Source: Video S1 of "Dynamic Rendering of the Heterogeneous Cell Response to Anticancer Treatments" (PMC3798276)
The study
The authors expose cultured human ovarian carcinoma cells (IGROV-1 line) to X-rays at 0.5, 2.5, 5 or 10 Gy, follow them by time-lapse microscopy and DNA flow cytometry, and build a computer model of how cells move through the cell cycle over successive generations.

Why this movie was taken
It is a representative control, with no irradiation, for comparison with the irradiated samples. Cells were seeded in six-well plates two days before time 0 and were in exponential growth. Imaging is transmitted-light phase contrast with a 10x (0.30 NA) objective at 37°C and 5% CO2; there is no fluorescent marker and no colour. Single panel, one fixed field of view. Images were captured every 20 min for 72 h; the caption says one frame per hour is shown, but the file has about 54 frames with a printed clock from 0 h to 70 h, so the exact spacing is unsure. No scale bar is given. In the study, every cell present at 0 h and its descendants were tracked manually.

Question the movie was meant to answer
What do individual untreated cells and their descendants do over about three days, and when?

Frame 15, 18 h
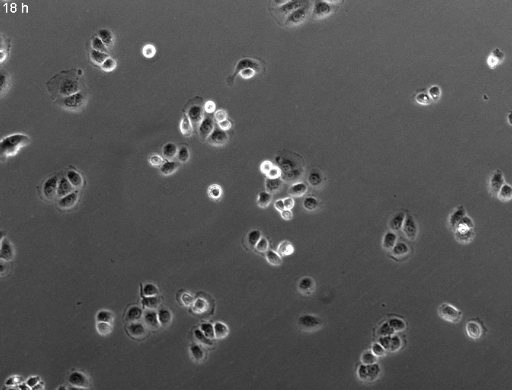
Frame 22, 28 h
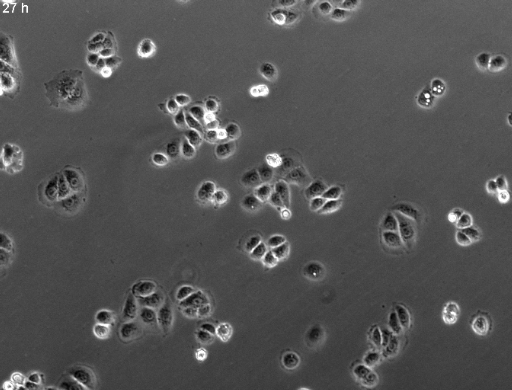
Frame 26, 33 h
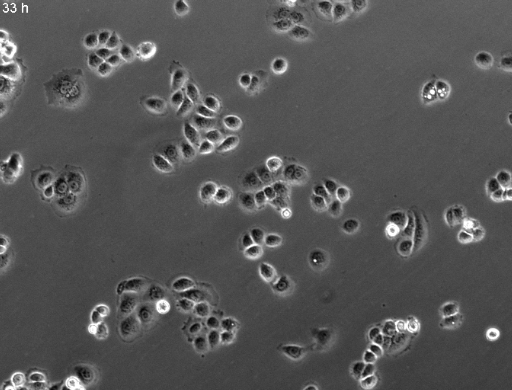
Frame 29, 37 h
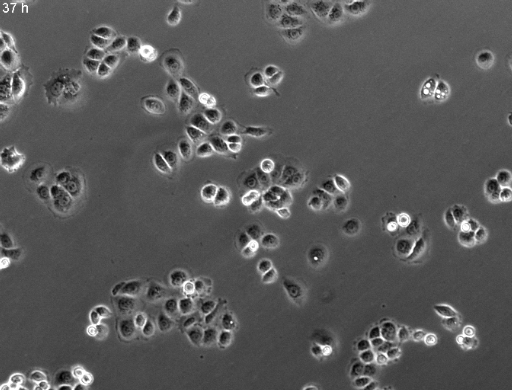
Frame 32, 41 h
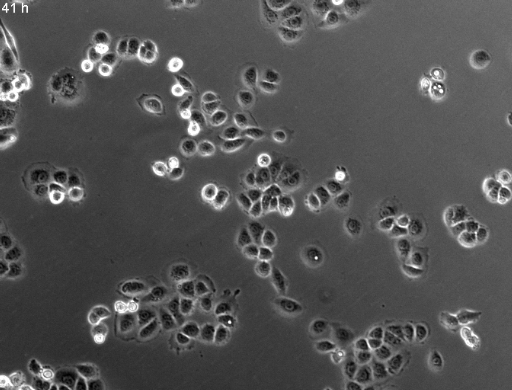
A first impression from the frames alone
An untreated cell apparently withdraws from the cycle for about 50 h or more while carrying a bright inclusion. The notes missed this. The daughter stays nearly in place and remains one flat, dim, well-spread cell while neighbouring lineages divide two or three times. A bright dot appears in it at about 24 h, stays single and looks larger late in the movie. No rounding is seen through at least 61 h, after which crowding makes its outline less certain, although the dot persists to 70 h. Its flatness and health argue against death. Spontaneous quiescence or senescence after inherited replication damage is plausible but inferred. Such a cell lies far outside the 15-30 h intermitotic times read here and would matter for fitting the control model.

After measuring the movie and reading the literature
Two untreated sister cells stop dividing together
In one untreated culture of ovarian cancer cells that divide about every 20 hours, both daughters of a division at 9 h stayed alive, flat and apparently undivided for about 61 h, one pair out of six followed, and the bright dot in one of them does not explain it because other dotted cells kept dividing.

The limits first. One movie, one pair, no molecular marker, and no second untreated movie in which to look again. Nothing here tells quiescence from senescence or names a cause.

What is seen is firm. A spindle-shaped untreated cell rounded by 6.7 h and cleaved at 9.3 h. The first reader noticed that its upper daughter never divided again, and that holds in every frame to 70.7 h, with the dot moving continuously through the late crowding. Frames are 80 min apart, so a quick rounding could be missed, but not easily the extra cell it would leave.

The reader missed that the sister did the same. She drifts downward, is joined by cells that round and divide against her, and ends as a flat cell in the right-hand colony. A strip centred on her shows the same unrounded nucleus in all 29 frames from 33 h to 71 h. Of six isolated sister pairs followed, five had both sisters round and divide and only this one had neither.

The dot is a side issue. It appears at about 20 h and probably grows, though saturation and a display jump make its size unreliable. Both dotted sisters of another lineage divided, after about 23 and 30 h; another dotted cell divided early; the arrested sister has none.

Control cells divide about every 20 h, so 61 h is far outside the usual range. Agreement between sisters hints at a state passed on by the mother, but one informative pair cannot exclude chance. Her slow, blebby mitosis suggested a mitotic timer; two other mothers that stayed round about as long gave four dividing daughters, which counts against duration alone. Inherited replication damage, shown in other cells, remains possible and untested.

Most of this is already in the source paper. It reports 4-8% quiescent untreated cells, builds compartments for them, and plots first-generation control cells left in the quiescent positions at 72 h (Fig 5; Video S3). So the worry that such cells were overlooked in fitting the control is wrong. The paper does leave out correlations between siblings. Undivided untreated cancer cells and correlated sisters are also in print.

Verdict: the observation is confirmed and extended to both sisters; cycle withdrawal is a fair description but its nature is unproven; the dot is incidental. It is a new case of a known kind. What remains open is whether quiescence comes in sister pairs, which the authors' pedigrees could answer.

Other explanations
1. Long mitosis arrests both daughters (mitotic stopwatch): about 15%. For: the mother was rounded at two samples before cleavage, so between 1.3 and 4 h round (about 2.7 h expected). Against: 2 of 2 other mothers rounded for about as long, at (488,205) and (435,319), had all 4 daughters round and divide. Those cells are loosely attached, so their rounding may overstate mitosis; I did not tabulate mitosis length across the field.
2. Replication damage inherited from the mother (first reader's idea): about 30% as specific cause. Documented in other cells; no test possible here.
3. Faulty segregation in a blebby mitosis: about 15-20%. For: bleb at frame 8, blebby upper daughter at frames 9-10. Against: each daughter shows a single ordinary-looking nucleus.
4. Each sister independently quiescent: about 30%, rough arithmetic above.
5. Missed mitosis in the 80-min gaps: <3% for A, about 3-5% for B (a check shows the same unrounded nucleus each frame).
6. Dot causes the arrest: about 2%; contradicted by dotted dividing cells and the dot-free arrested sister.
7. Dying cells: <3% up to 70 h; both stay attached and spread.
Mechanisms 1-3 overlap; percentages are not meant to sum to 100.

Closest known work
Nearest opened: PMC3798276 (source paper, opened): same cells, 4-8% quiescent and gen1 quiescent cells plotted at 72 h; no sister pairing.
PMC13624361 (opened at search terms): untreated MDA-MB-468, 72 h tracking; 39 of 4,000 initial cells survived undivided. Same phenomenon; different line, and those are initial cells rather than two sisters seen being born.
PMC5364389 (opened at search terms): unperturbed cells; S-phase damage leads through p53 and p21 to G1 arrest after mitosis; sisters correlate in p21 (R=0.81) and G1 length (R=0.53). Supplies mechanism and sister similarity; non-transformed cells with reporters.
PMC6299096 (opened at search terms): HCT116 sister intermitotic times correlate (rho 0.73), with similar fates; no non-dividing pair in the passages read.
PMC11466822 (review, opened at search terms): long mitosis arrests daughters; the lead for rival 1.
PMC7072138 and PMC9708068 (search openings only, not opened): spontaneous senescence in primary ovarian cancer cells; sisters jointly stopping in intestinal organoids.
Left as new: one documented IGROV-1 pair, undivided for about 61 h, with a direct sign that the inclusion is not linked to arrest.

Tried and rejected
Dot as marker or cause of arrest: rejected.
Long mitosis as sufficient cause: came out against (2 of 2 other long-rounded mothers gave dividing daughters).
Missed mitosis or identity swap: no sign.
Unfavourable spot in the dish: neighbours of B divide in contact with it.
Size of B by automated halo distance: not clean; several frames do not separate B from its largest neighbours.
Pair at (65,110): divides, then appears to re-fuse into a multinucleate flat cell; the authors already count re-fused cells, so it is set aside.
Pair at (402,233): too crowded to assign sisters, not counted.
5 Gy movie: large flat cells seen, not traced.

